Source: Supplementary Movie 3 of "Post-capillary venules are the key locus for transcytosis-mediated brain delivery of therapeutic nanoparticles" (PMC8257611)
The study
The authors use two-photon microscopy through a cranial window over the somatosensory cortex of living mice to follow how drug-carrier liposome nanoparticles, about 135-140 nm across and coated with an antibody against the transferrin receptor (RI7217), interact with different types of brain blood vessel.

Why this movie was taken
It belongs to the part that follows the nanoparticles in the cortical microvasculature over the first 2 h after injection into the bloodstream. Red is the nanoparticles (RI7-L-A550, Atto 550 in the lipid bilayer); green is co-injected 2 MDa FITC-dextran, which fills the vessel lumen; overlap looks yellow. Single panel, probably a crop of a larger field and a projection of a Z-stack (stacks were taken with 2.5 µm steps). Vessel types are not labelled in the frames. The mouse was probably wild type and anaesthetised (not stated for this movie). Stacks were about 7.5 min apart; the printed clock gives time from nanoparticle injection, 0 to 120 min. Scale bar 10 µm.

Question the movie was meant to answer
Where is the nanoparticle signal relative to the vessels, does this change over time, and does it differ between vessels?

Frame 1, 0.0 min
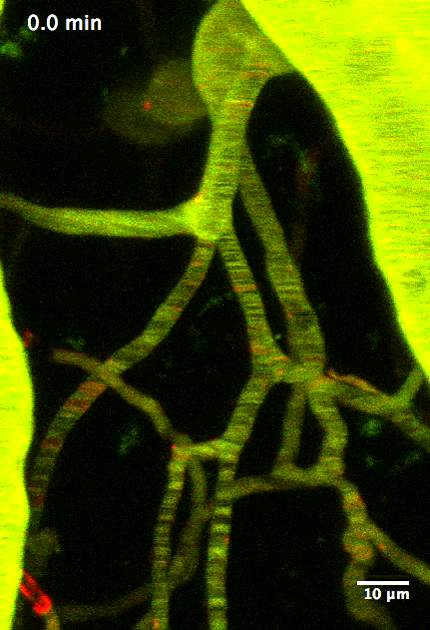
This is the blood supply of living mouse cortex: wide vessels, probably at or near the surface, flank a network of branching capillaries only about 3-5 µm across, where red cells pass nearly in single file. Endothelial cells sealed by tight junctions line these vessels and keep large solutes in the blood. They take up iron by binding transferrin to receptors on their luminal membrane and internalising it; RI7217 on the liposomes targets that receptor. The experiment asks whether nanoparticles leave the circulating pool to bind or enter endothelium, in which vessels, and whether any cross into the tissue.

At time zero most nanoparticles are still in circulation, because their signal largely overlaps the dextran-filled lumen and no continuous nanoparticle lining marks the walls. Perfusion looks active: the fine cross-bands in the capillaries are probably red cells, which exclude dextran, passing during the scan. A few nanoparticle-rich spots already sit at walls and branch points, and one short segment beside a wide vessel carries nanoparticle signal with little dextran, perhaps early adhesion or a poorly perfused capillary. The dark tissue argues against gross dextran leakage; its faint patches are probably autofluorescence. Vessel identity as arteriole or venule cannot be settled without flow direction.

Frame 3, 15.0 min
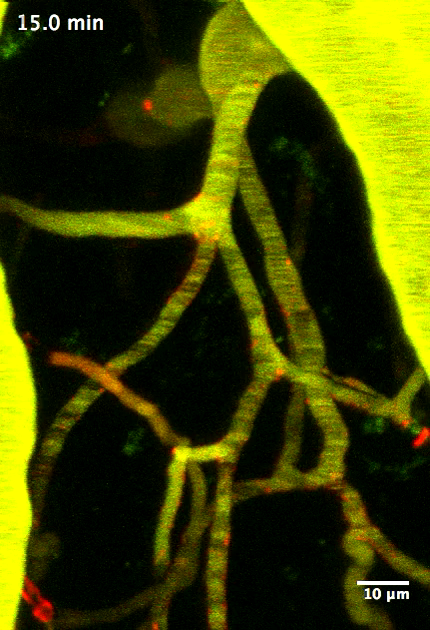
Nanoparticles are beginning to leave the circulating pool and attach to the capillary endothelium. More discrete nanoparticle spots dot capillary edges and branch points at 7.5 and 15 min, while the lumen still carries both labels. This fits RI7217 binding transferrin receptors, possibly clustered or internalised, but spots alone cannot separate surface binding from uptake or nonspecific sticking. The wide vessels show no comparable spots, though their near-saturated lumen could hide them.

Local flow also matters. One capillary without red-cell bands grows steadily richer in nanoparticles relative to dextran, so they are being retained there, probably in slow plasma or along the wall. Below its junction, another capillary loses its bands by 15 min and becomes a bright plasma column ending abruptly, suggesting a stall. Near the right-hand wide vessel, a nanoparticle-rich, dextran-poor body now interrupts a capillary, perhaps a lodged cell or aggregate. Dextran shows no gross leakage, and no clear nanoparticle spread into tissue is visible.

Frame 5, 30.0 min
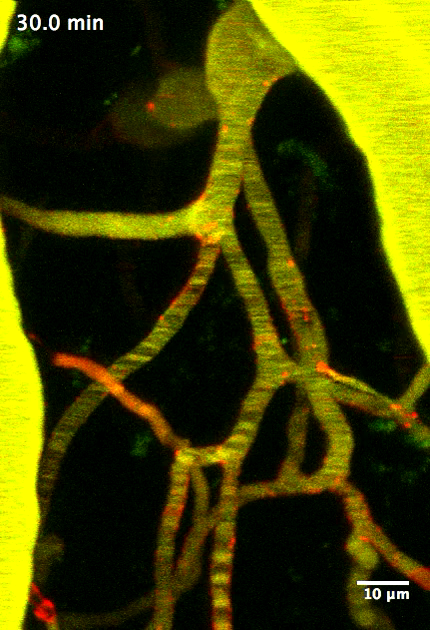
Capillary endothelium keeps accumulating nanoparticles while the circulating pool persists. Several wall spots hold their positions from 15 to 30 min despite the red-cell bands beside them, so those particles are firmly held, and new spots join them, giving some lower capillaries a patchy nanoparticle edge. Receptor binding, perhaps followed by endocytosis, would explain this, but these images cannot tell surface from intracellular particles.

Capillary flow is changing too. The apparent stall below the junction was transient: by 22.5 min its dextran column extends onward with red-cell bands, and spots now line its walls. The body near the right-hand wide vessel has also gone by then, leaving small spots, so it was probably a temporary plug that moved on or broke up. The unbanded capillary still grows richer in nanoparticles, supporting retention where flow is slow. By 30 min a thin side branch beyond the confluence brightens in both labels, most nanoparticle-rich at its mouth, so a column of plasma has probably filled it and concentrated particles there. No spread into tissue is evident, and the wide vessels remain too bright to judge.

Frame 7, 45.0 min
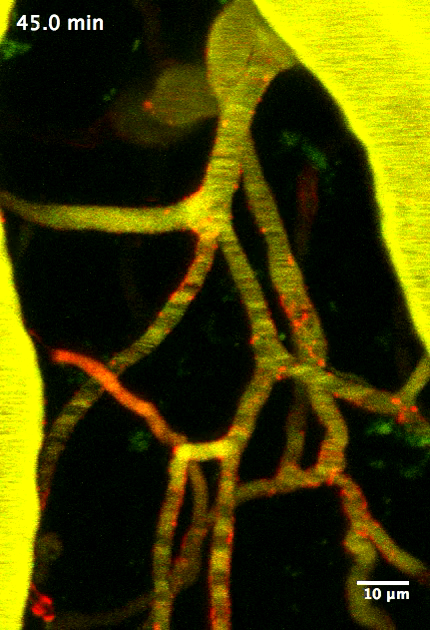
Capillary endothelium continues to collect nanoparticles, with the clearest gain where one capillary nears a confluence: a few spots at 30 min become a dense cluster by 45 min, although red-cell bands show that blood still passes. The cluster forms around a patch of lumen about 3 µm across that has stayed in one place since 0 min with roughly half the surrounding dextran. This is probably an endothelial nucleus bulging inward, as known in brain capillaries (PMC10503221), or a cell fixed to the wall. Particles gathering near a nucleus would suit endocytosis, but disturbed flow could also favour this site. Much of the lower network also has more wall spots. The unbanded capillary remains strongly enriched in nanoparticles.

Flow keeps fluctuating. At 37.5 min the capillary below the upper junction held broad, dextran-poor blocks between plasma gaps, and fine bands returned by 45 min. Its blood cells probably slowed or stopped briefly; the blocks' nanoparticle signal may come from particles on the cells or on the wall around them. The plasma in the thin side branch had largely gone by 37.5 min. A faint capillary near the right-hand wide vessel becomes nanoparticle-rich by 45 min, perhaps a new plug. No tissue entry is evident, and the wide vessels remain too bright to judge.

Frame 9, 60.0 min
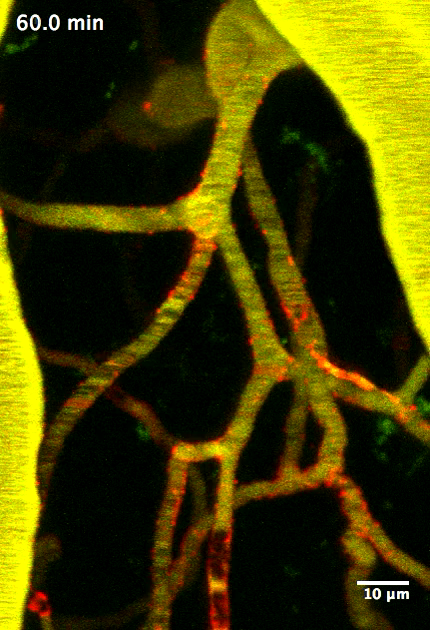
Endothelium keeps gathering nanoparticles: wall spots now mark more of the network, including the horizontal branch from the upper junction, and many persist beside passing red cells. A few spots also dot the outer edge of the left wide vessel, the first sign of attachment there, although a capillary running alongside may supply some; the right one's edge shows almost none.

The unbanded capillary loses most of its bright nanoparticle signal by 52.5 min, and its dextran falls by about two thirds too, leaving a dim lumen with scattered wall spots. Its enrichment was therefore mostly a removable luminal pool. That plasma was displaced, perhaps partly by blood cells, since no fine bands of resumed flow appear. The plug-like signal near the right-hand wide vessel also clears.

Elsewhere flow seems newly obstructed. A lower capillary holds dextran-poor blocks at 52.5 and 60 min, probably packed red cells or a lodged leukocyte; nanoparticles outline them, on the wall or on the cells. Between the two lower capillaries, a curved capillary filled until 45 min loses about half its dextran. Beyond the confluence, the thin side branch refills with nanoparticle-rich plasma and holds it to 60 min, so it is probably slow or stalled. Tissue entry is still not evident.

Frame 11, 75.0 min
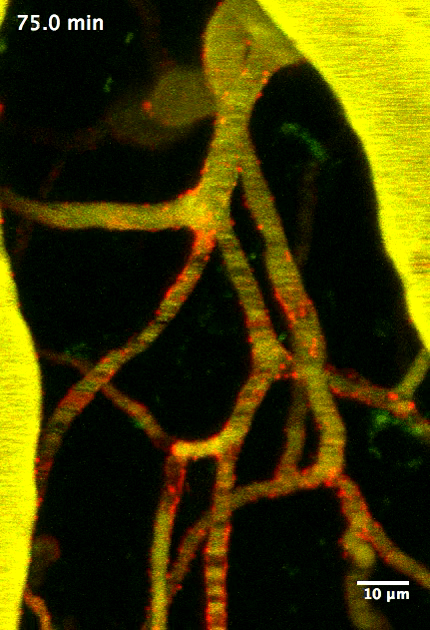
Capillary endothelium holds its bound nanoparticles while the obstructions around them come and go. The lower capillary blocked at 60 min carries red-cell bands again by 67.5 min, yet spots still stud both its walls at 75 min. The particles there are therefore held on or in the endothelium rather than only on the stalled cells, although the stall may have helped deposit them.

The thin branch beyond the confluence dims by 67.5 min and by 75 min has lost its plasma, leaving scattered spots, so its signal was mostly a removable pool rather than dense wall deposition. The nanoparticle-ringed body beside the left wide vessel, there since 0 min, persists to 67.5 min, then gives way to a filled lumen, consistent with a lodged cell moving on after more than an hour.

New interruptions appear elsewhere. The curved capillary between the two lower ones has almost no dextran left at 75 min, probably because plasma stopped entering it. A short branch near the right-hand wide vessel dims in both labels at 67.5 min and refills by 75 min. The capillary below the upper junction briefly holds a dextran-poor block at 67.5 min, and another occupies a lower-left branch at 75 min, probably blood cells. The left wide vessel's edge keeps its sparse spots. Tissue entry is still not evident.

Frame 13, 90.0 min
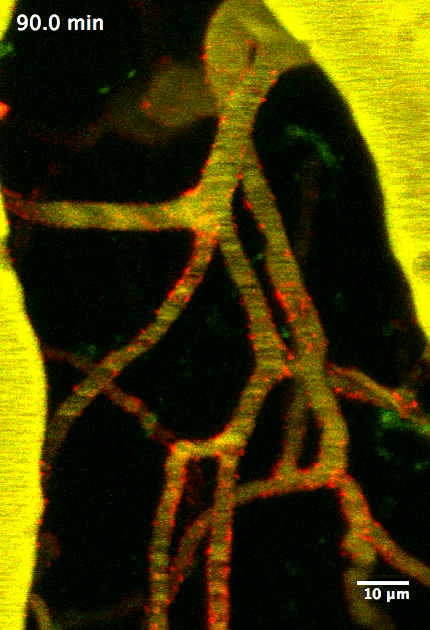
The endothelium's bound nanoparticle pool is still thickening in places, with more wall spots than at 75 min. The dense cluster before the confluence persists through 82.5 and 90 min while red-cell bands pass, and its nanoparticle signal grows by about a quarter. The cluster lasts, but its individual spots cannot be followed in place from 45 to 90 min, so particles may creep along the wall, merge within endosomes or exchange with blood. The lower capillaries have an almost continuous row of wall spots. In the lower-left branch, the block clears by 82.5 min, and spots line both walls once banded flow resumes, so deposition does not require an ongoing stall.

Perfusion keeps shifting. The short branch near the right-hand wide vessel, filled at 75 and 82.5 min, again loses its dextran by 90 min, leaving faint nanoparticle signal, probably from a repeated plug, though a focal shift could contribute. The thin branch beyond the confluence regains a nanoparticle-rich plasma column by 90 min. The thin left capillary has lost dextran close to its lower junction.

The faint nanoparticle signal between the two lower capillaries follows the curved capillary that carried dextran until 67.5 min. Only a short dextran stub reappears at 82.5 min and is gone by 90. The signal is therefore an unperfused vessel's contents or wall, not tissue entry.

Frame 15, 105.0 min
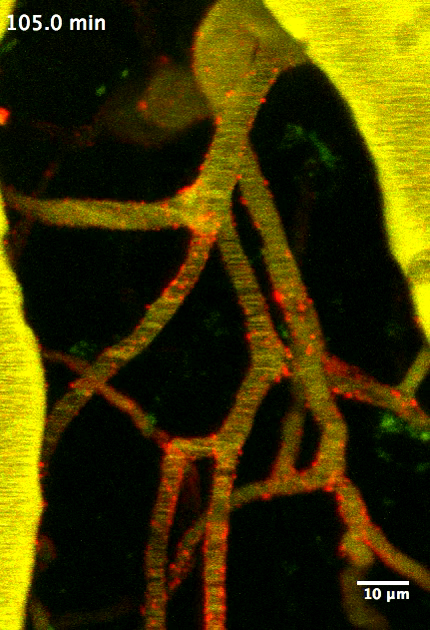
Endothelium mainly holds the nanoparticles it has already captured: wall spots are about as numerous as at 90 min. The cluster before the confluence keeps nearly all its signal while red-cell bands pass, now in fewer, brighter spots, so particles may be coalescing, perhaps in endosomes, rather than leaving. The lower capillaries remain studded along both walls.

Perfusion is still switching. The short branch near the right-hand wide vessel refills with dextran by 97.5 min and stays filled, supporting a transient plug at 90 min. Meanwhile, the thin strand beyond the confluence loses its dextran: by 97.5 min only a short column remains, and by 105 min a nanoparticle-rich, dextran-poor wedge occupies its origin, perhaps a lodged cell carrying particles. The thin left capillary now holds a continuous dextran column, but it still ends short of the lower junction and shows no red-cell bands, so flow through it is doubtful. The curved capillary between the lower ones remains without dextran.

The left wide vessel's outer edge carries sparse spots, whereas the right one's has only a few, near the short branch. This hints at weaker binding than in capillaries and a difference between the two, though glare may hide more. The faint signal in the curved capillary stays on its former course, so tissue entry remains unsupported.

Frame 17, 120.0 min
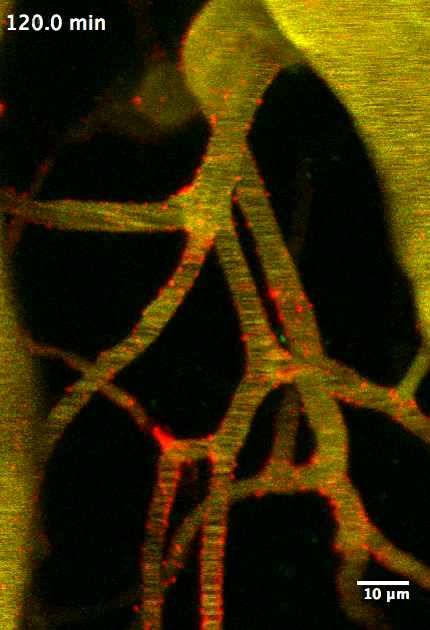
Capillary endothelium ends the two hours still holding its nanoparticles: spots stud the lower capillaries along both walls and the pre-confluence cluster persists, while red-cell bands pass. Luminal obstructions remain changeable. The wedge beyond the confluence is gone by 112.5 min and the strand refills with dextran, supporting a lodged cell that moved on. The thin left capillary's dextran still stops short of the lower network, and nanoparticles now brighten sharply in that dextran-poor gap at 112.5 and 120 min. Particles are probably collecting at an existing blockage, perhaps on a lodged cell; earlier deposits of this kind cleared, so stable binding cannot be assumed. The curved capillary between the lower ones stays without dextran.

The wide vessels dim sharply and their edges blur at 120 min while most capillary lumens change little, so a focal shift is likelier than loss of the circulating pool. With less glare, scattered spots show on the left vessel and almost none on the right, strengthening the hint that binding differs between vessels. Arterioles and venules might differ in receptor abundance, but vessel type is unproven here. Over the whole movie, dextran in the funnel-shaped vessel falls by about a quarter while nanoparticle signal does not, so many nanoparticles still circulate. Nanoparticle signal in the curved capillary does not spread, so tissue entry remains unsupported.

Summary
Cortical capillaries deliver blood through a branching network whose endothelium keeps large solutes in the lumen and carries transferrin receptors, which RI7217 targets. At 0 min, nanoparticles mostly circulate with dextran, and few mark the walls. By 15-30 min, discrete spots collect on capillary edges and branch points, and several hold position while red cells pass. Spots rise from about 50 at 0 min to 140 at 30 min and 240 at 60 min, with a dense cluster before one confluence from 45 min. They level off near 270-280 from 90 to 120 min, while the lumen still carries both labels.

Flow fluctuates throughout. Many obstructions are temporary: one lower capillary blocked at 60 min flows by 67.5 min. Others last: a nanoparticle-ringed body beside the left wide vessel stays from 0 to 67.5 min, and a curved capillary between the lower ones loses its dextran by 75 min and does not regain it. Some bright deposits vanish: the unbanded capillary, nanoparticle-rich at 30 min, dims in both labels by 52.5 min. Durable wall attachment is thus distinct from removable luminal accumulation.

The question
The movie answers this partly. Nanoparticle signal lies first in the lumen (0 min), then increasingly as spots on or in capillary walls (30, 60, 90 and 120 min), clearly showing a change over time. Surface binding and endocytosis cannot be separated, and without a non-targeted control the movie does not prove receptor dependence. No spread into tissue is evident; the faint signal between the lower capillaries follows a vessel that had been perfused. Single particles or low levels could be missed.

Differences between vessels are only suggested. Spots mark capillaries and the funnel-shaped vessel they join; from about 60 min a few line the left wide vessel's edge, and almost none the right's. Glare, focal shift at 120 min and unidentified vessel types prevent an arteriole-venule comparison.

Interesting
Nanoparticle-rimmed, dextran-poor bodies appear in capillaries (beside the left wide vessel from 0 to 67.5 min; in a lower capillary at 52.5-60 min). They may be lodged leukocytes or packed red cells; elsewhere in this study, leukocytes are seen carrying nanoparticles. Obstruction is fairly certain, cell identity is not. Labelling neutrophils and red cells, with vehicle and untargeted-liposome controls, would test whether nanoparticles cause or merely mark stalls.

The unbanded capillary gained nanoparticles relative to dextran by 30 min, then lost both. Slow plasma flow may retain liposomes selectively by weak, reversible wall contact. The change is clear, the mechanism speculative. Line scans of flow, with untargeted liposomes, could test it.

The cluster before the confluence forms around a fixed dextran-poor patch present from 0 min, perhaps an endothelial nucleus bulging inward. The cluster lasts from 45 min, but its individual spots do not stay put, which could mean movement, merging or exchange. Perinuclear endosomes, local receptor abundance or disturbed flow could each explain it. Imaging every few seconds with labelled endothelium and nuclei, then electron microscopy of the same segment, could distinguish these.

